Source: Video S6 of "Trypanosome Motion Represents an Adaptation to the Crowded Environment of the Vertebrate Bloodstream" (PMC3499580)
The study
The authors film cultured wild-type bloodstream-form Trypanosoma brucei brucei (strain 427) with high-speed microscopy in different surroundings, and analyse how the flagellum beats and the cell moves. Each cell has a single flagellum that starts at the flagellar pocket, runs attached along the cell body and extends freely beyond its anterior end.

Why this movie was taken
To compare swimming in media of two viscosities. Transmitted light, no fluorescent marker, recorded at 200 frames per second. Top row (A): low-viscosity medium in an 800 µm microchannel. Bottom row (B): medium with blood viscosity on a glass slide, so the chamber differs as well as the viscosity. In each row the same recording is played 10x slowed (left), 5x slowed (middle) and in real time (right), so the three panels show different moments at once. Small clocks at the panel edges are partly cut off; at least one reads in ms. No scale bar is visible.

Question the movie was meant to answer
How do the flagellar beat and the movement of the cell compare between low-viscosity and blood-viscosity medium?

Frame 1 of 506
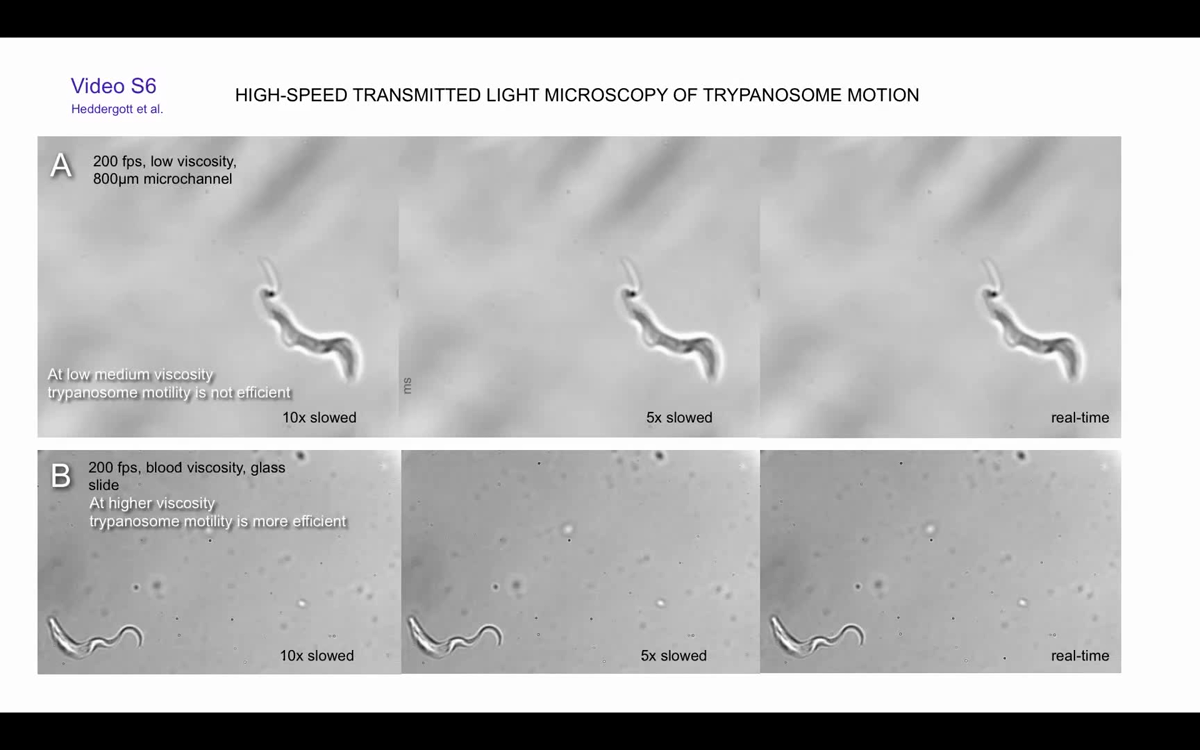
Each trypanosome is a motor and a hull in one: dynein slides the doublet microtubules of the flagellar axoneme, and because the flagellum is attached along the body, its bends also deform the elastic microtubule corset under the membrane. From other work, waves running from the flagellar tip toward the base pull the cell forward, flagellum first, while base-to-tip waves tend to reorient it or push it back. At this size inertia is negligible, so progress depends on how the waveform works against viscous drag. The experiment asks how that waveform and the resulting travel change at blood viscosity, although the chamber changes too.

All panels start at the same moment. In low viscosity, the cell body is bent into a loose S, and a thin process, probably the free anterior flagellum, meets it at a sharp kink; the stouter opposite end, probably posterior, is hooked. In blood-viscosity medium, the cell tapers from a thick posterior into a slender anterior carrying smooth, successive bends out to the flagellar tip, as expected of a regular travelling wave. One still cannot give wave direction, beat frequency or speed, so the captions' claim about efficiency remains to be tested by the coming frames.

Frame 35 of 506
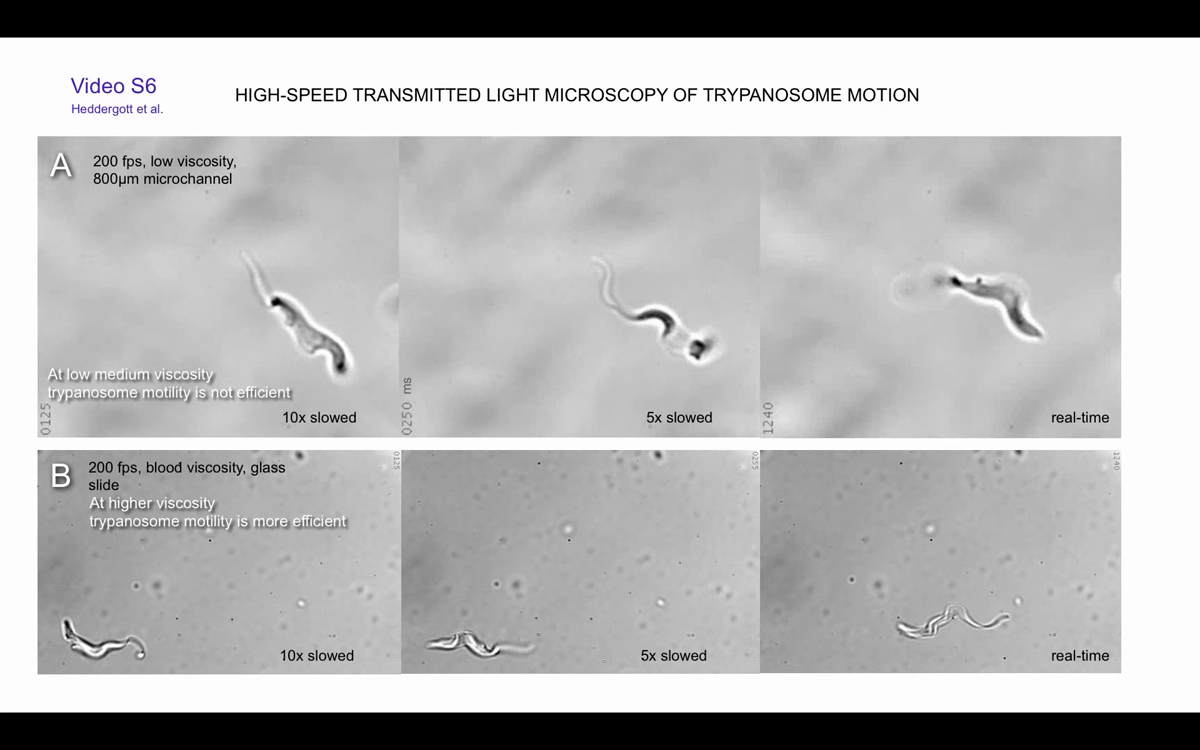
Both cells are swimming flagellum first, but the blood-viscosity cell turns its beating into much more travel. By about 1.24 s on the real-time clocks, it has advanced about one cell length along a fairly straight path, and its body and flagellum stay mostly in focus as bends reshape them. In low viscosity, the cell shifts by about a third of its length, although its flagellum passes repeatedly through hooks and S-curves.

Its ends often darken into compact spots or blur, so the body is probably tilting and rotating out of plane; the "sharp kink" I noted earlier may partly be such a bend seen end-on. Movement in depth could therefore hide some of its travel.

Without inertia, an unchanged waveform in a simple fluid should give the same advance per beat at any viscosity. Extra load probably alters the waveform or limits rocking, though the nearby glass could contribute. Forward travel fits tip-to-base waves, and the slowed replay of the blood-viscosity cell shows them: each bend forms at the flagellar tip and moves back toward the body.

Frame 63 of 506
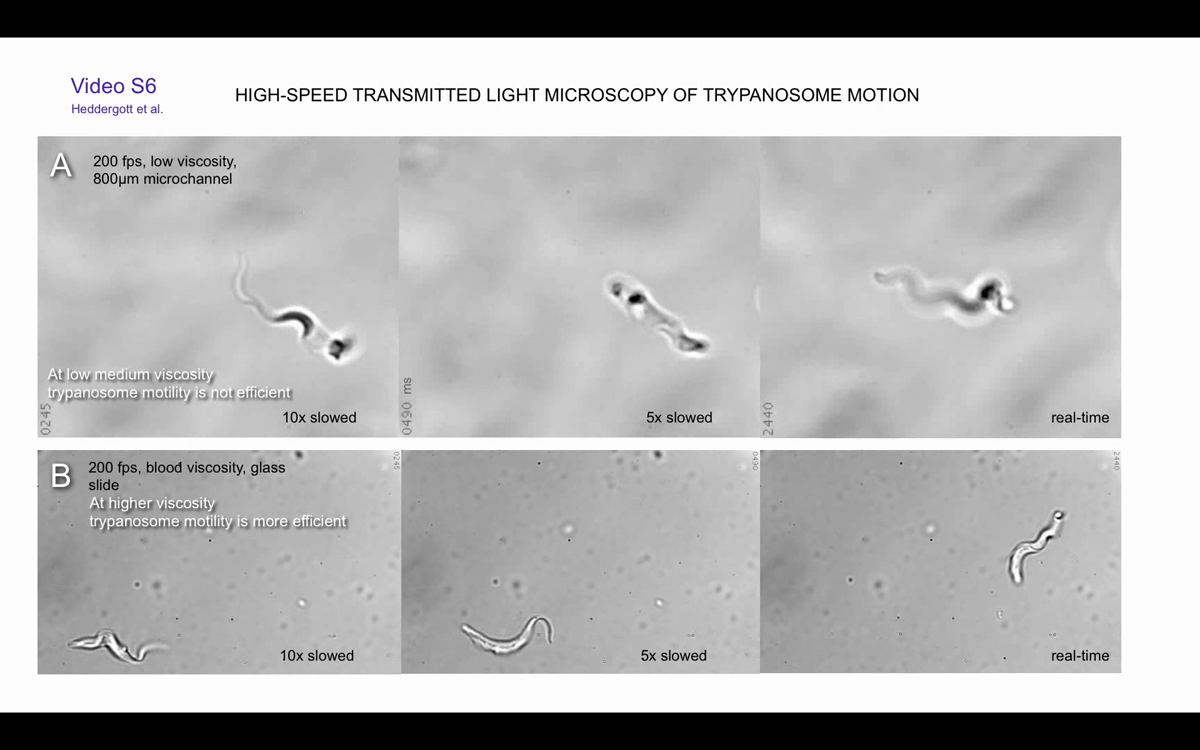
The blood-viscosity trypanosome keeps converting its beat into travel even while steering. Its free anterior flagellum curls hard to one side at about 1.6 s and the body follows by about 1.84 s. The cell then continues along the new heading with little change of pace, gaining roughly nine-tenths of a cell length between 1.24 and 2.44 s. The fairly straight path I described earlier was thus only its first leg. Probably an asymmetric bend near the tip pulls the front sideways and viscous drag makes the body trail behind it, although a brief base-to-tip wave could also reorient the cell.

In low viscosity, the cell swings without comparable progress. It looks strongly shortened at 1.64 s, then stretches into a long wave at 2.08 s, supporting tilting out of plane rather than a change in length. From about 1.5 to 1.75 s the front is coiled in depth and little of its beating shows, so a weak or paused beat cannot be excluded there; before and after, the flagellum bends vigorously. Probably much of its work goes into rocking and rolling the body.

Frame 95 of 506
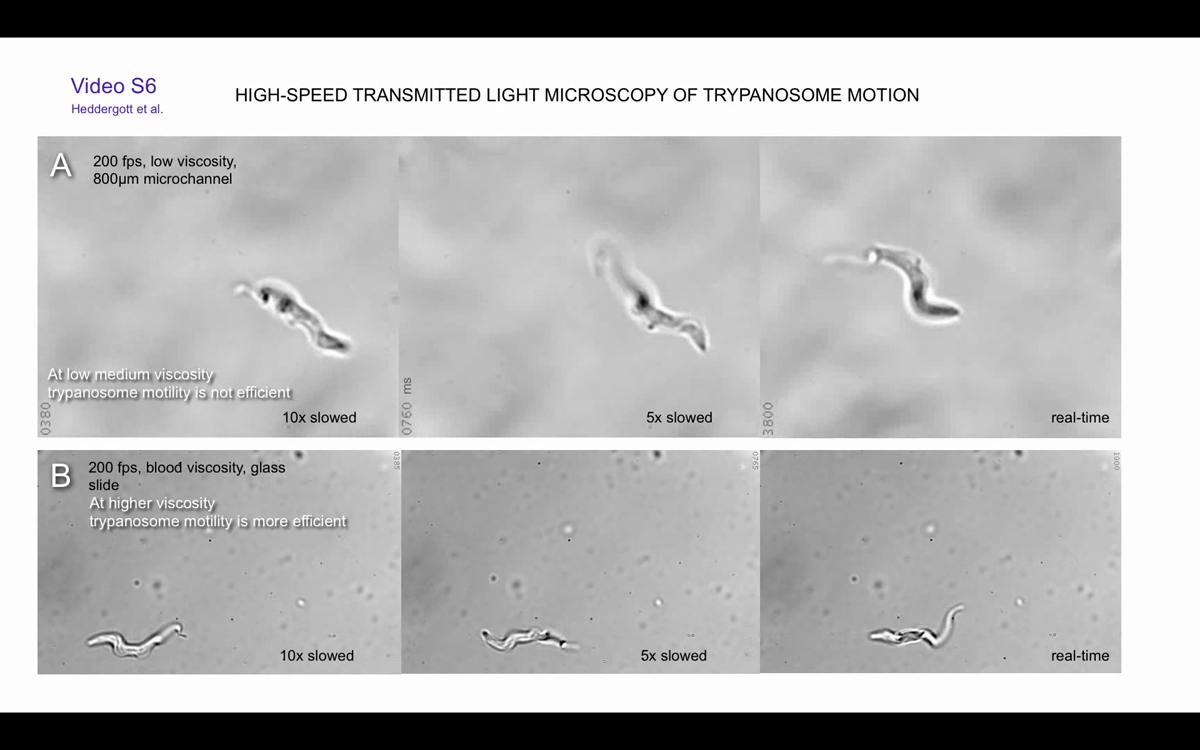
The blood-viscosity trypanosome is back near its start only because its real-time recording has restarted: its clock fell from about 2.64 s to 0.08 s, so this is a replay, not a reversal. Read on one time base, its rear end advances by a little over 0.6 of a cell length from about 0.25 to 1.0 s, slowing between about 0.5 and 0.68 s. That is roughly 0.85 lengths per second. Bends travel along the flagellum from its tip while the thick posterior holds slower, broader bends.

Between 0.25 and 0.76 s the low-viscosity cell's posterior barely leaves its place, although the flagellum hooks, straightens and tilts out of focus. Later, from 2.44 to 3.80 s, it gains about a third of its length, flagellum first, while its front swings almost at right angles to the rear by 3.52 s and back again. Its beat therefore still yields weak net forward thrust; probably much of each stroke rocks the whole cell.

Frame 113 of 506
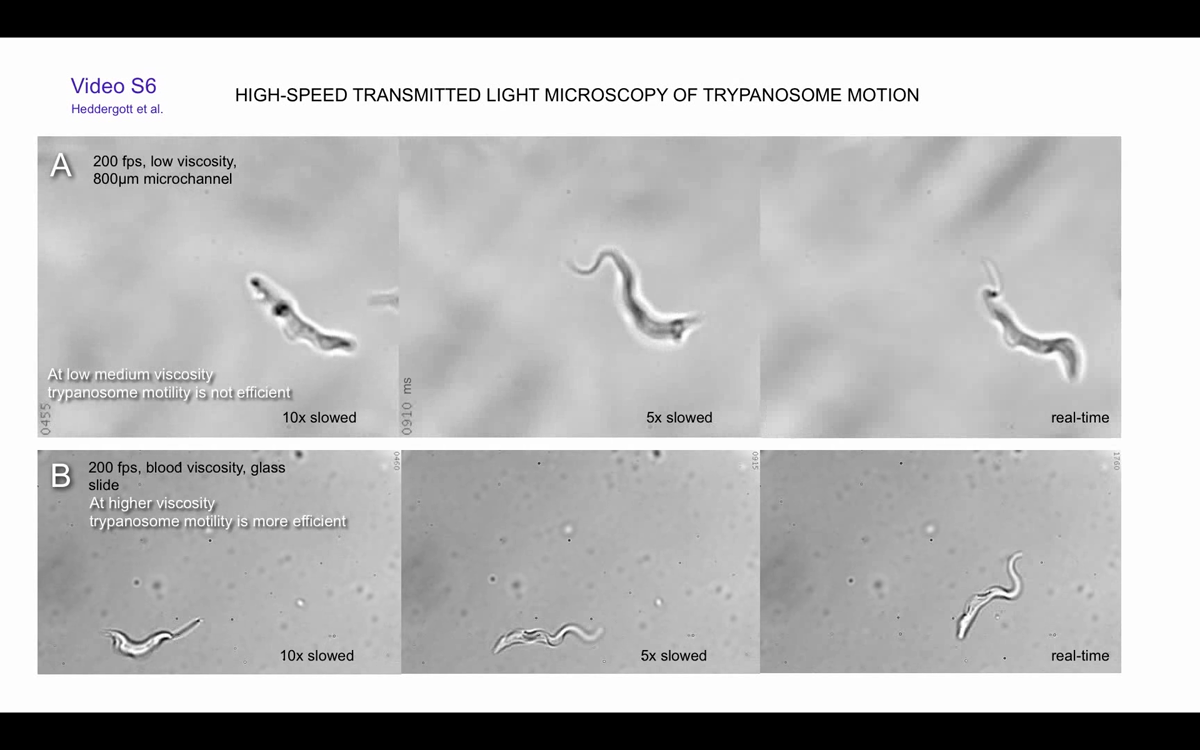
The low-viscosity trypanosome swings and tilts its whole hull but hardly advances. Between 3.80 and 4.40 s its front swings from pointing ahead to nearly at right angles and back, while the thick posterior shrinks to a dark, compact shape at about 4.16-4.28 s, then lengthens again, as expected if the body tips end-on. The rear ends only about a quarter of a cell length from where it began. Its later jump is the recording restarting, since the opening S-shaped pose returns.

The blood-viscosity cell repeats the turn seen earlier, now better resolved: the flagellum is curling to the side by about 1.44 s, and the body has swung in behind it by 1.76 s. Within its straight run, the flagellum goes from extended to curled and back to extended between about 0.405 and 0.46 s. If that is one cycle, it beats near 20 times per second, though one cycle is slim evidence. The low-viscosity flagellum is too foreshortened at those times for comparison.

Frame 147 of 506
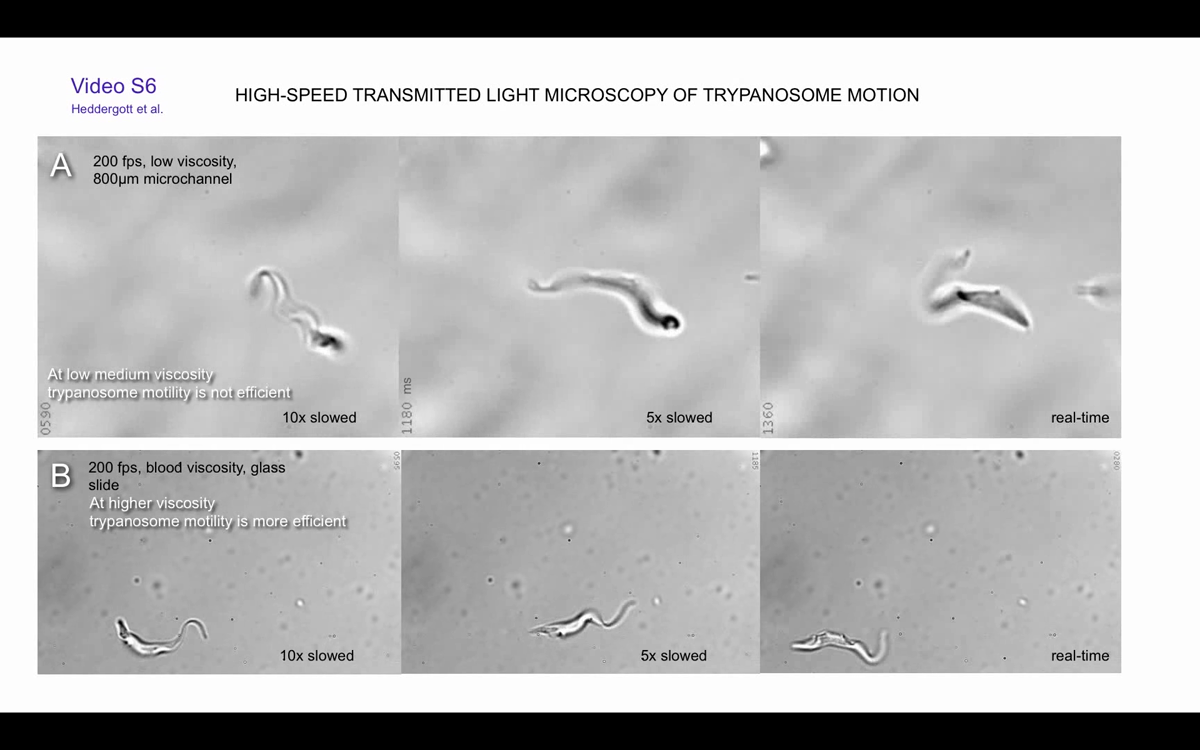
The low-viscosity trypanosome keeps turning its curved body through depth instead of gaining ground. At 0.44-0.50 s its front shows as compact dark spots that change little for about a beat's length, so its beat is either seen along its length or briefly weak, while the posterior lies flat; by 0.59 s the flagellum is back in plane as a loop and the posterior has become the dark spot, as it also was at 0.20 s. A stiff, straight cell tipping up would foreshorten as a whole, so my "tips end-on" was too simple: probably a three-dimensionally bent body is rolling and flexing, bringing its ends toward the viewer in turn. Its rear moves only about a quarter of a cell length from 0.20 to 1.36 s, though motion in depth is hidden.

In blood-viscosity medium, the rear advances about a third of a cell length in 0.27 s (0.915-1.185 s), and most of one length from 1.76 to 2.72 s, before its replay restarts. More of its beating probably becomes thrust. Between 0.46 and 0.595 s its flagellum repeatedly curls and re-extends, close to my 20 per second, and each bend forms at the tip and runs toward the base.

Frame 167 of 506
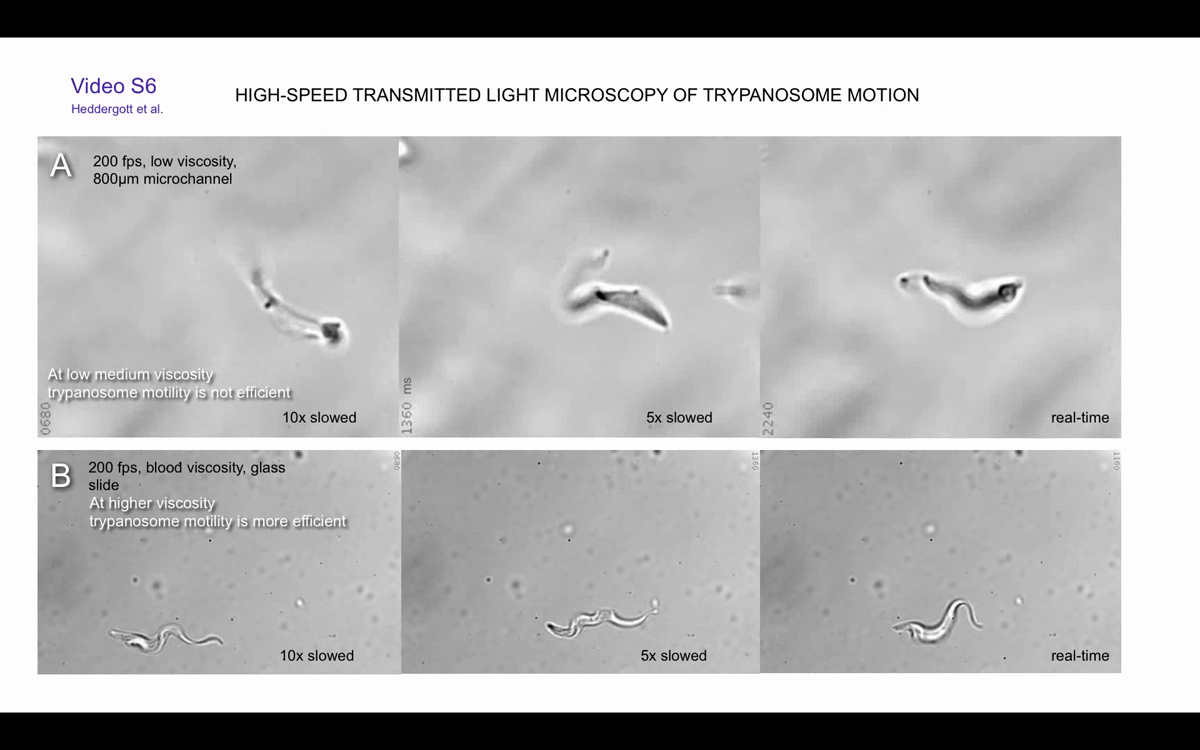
The matched stretch of about 0.88 s in the real-time recordings shows what the low-viscosity trypanosome does with its beating: it changes heading instead of gaining ground. From 1.36 to 1.92 s its posterior tip stays nearly in place while the front coils and blurs out of plane. By 2.12 s the cell lies flat as a large S and the rear has swung sideways, leaving the body at a new angle without clear forward gain. In blood-viscosity medium, from 0.28 to 1.16 s, the rear advances about four-fifths of a cell length.

Near 0.64 s both ends of the low-viscosity cell darken together, so "in turn" was too strict; the body is probably arched through depth while it rolls.

Even the efficient swimmer does not glide rigidly. Its posterior stays hooked to one side for several beats and straightens between about 0.63 and 0.68 s, so its rear tip swings sideways and hardly gains while the flagellar tip moves ahead. Bends keep entering at the flagellar tip throughout, so a hook held this long is probably a curved hull rolling slowly rather than a single wave reaching the posterior.

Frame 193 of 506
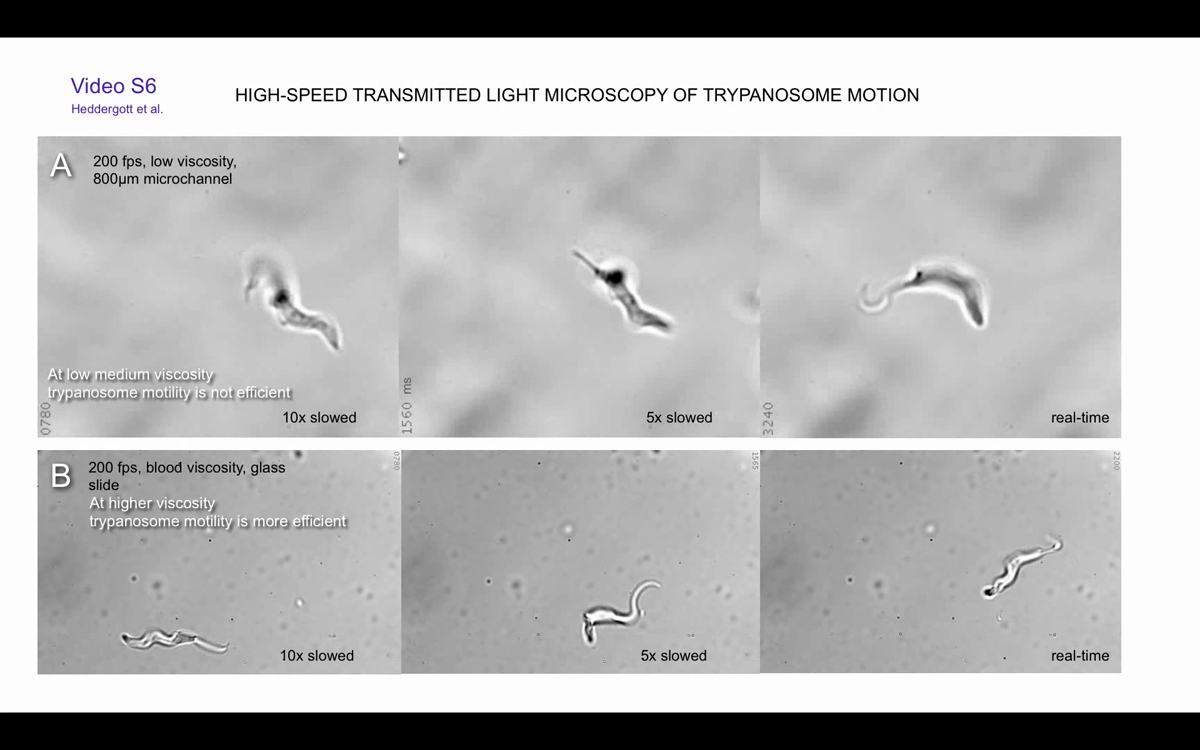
The blood-viscosity trypanosome steers with its whole hull. Between about 1.50 and 1.565 s its front leans into the new heading while the thick posterior is hooked the opposite way, giving a Z-shape; by about 1.84 s it has straightened along the new course. My picture of a body passively dragged round was therefore too simple: the hooked posterior probably acts as part of the rudder, and drag on both ends turns the cell. Despite the turn, its rear gains about three-quarters of a cell length from 1.16 to 2.20 s.

In low viscosity the rear gains only about a fifth of a length from 2.24 to 3.24 s, and essentially nothing from 1.36 to 1.56 s. Its posterior goes from end-on to flat within roughly 20 ms near 0.70 s, too abrupt for slow rolling alone. Fast flexing through depth probably contributes, so the apparent roll in widely spaced samples may be partly aliased beating.

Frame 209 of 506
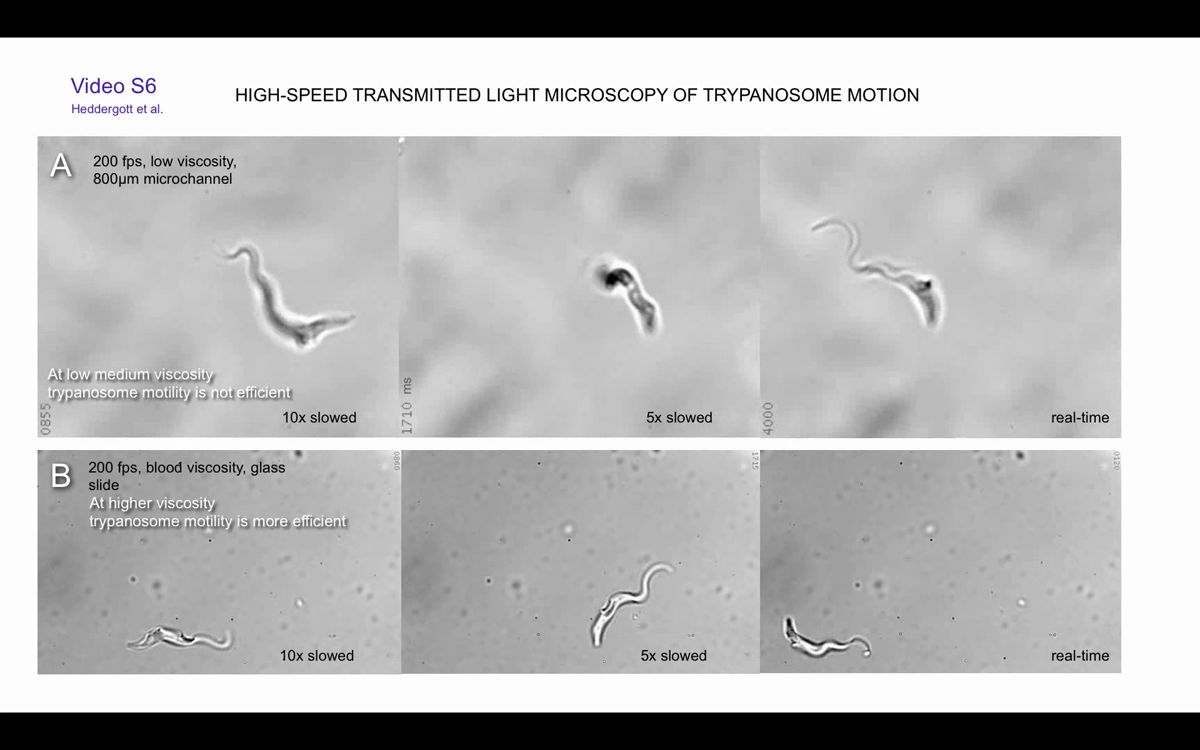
The blood-viscosity trypanosome pivots about its rear as it turns: the rear tip hardly advances from about 1.565 to 1.715 s while the hooked posterior unfolds and the front extends along the new heading. The centre of the cell still moves about a tenth of a length in that 0.15 s, only slightly below its usual pace, so the held rear is part of the turn rather than a stop. The rear then gains roughly half a cell length from 2.20 to 2.72 s before the replay restarts.

In low viscosity, the rear gains about a quarter of a length from 3.24 to 4.00 s, mostly near the end as the posterior swings round. From 1.60 to 1.71 s its front stays compact and dark, longer than one cycle of my tentative 50 ms beat, so sustained tilting or coiling probably accompanies the fast flexing, and little of the beat itself is visible. Between about 0.82 and 0.855 s it lies flat: a hook forms at the flagellar tip and shifts back along the flagellum, which is tip-to-base propagation, so weak travel need not mean a reversed wave.

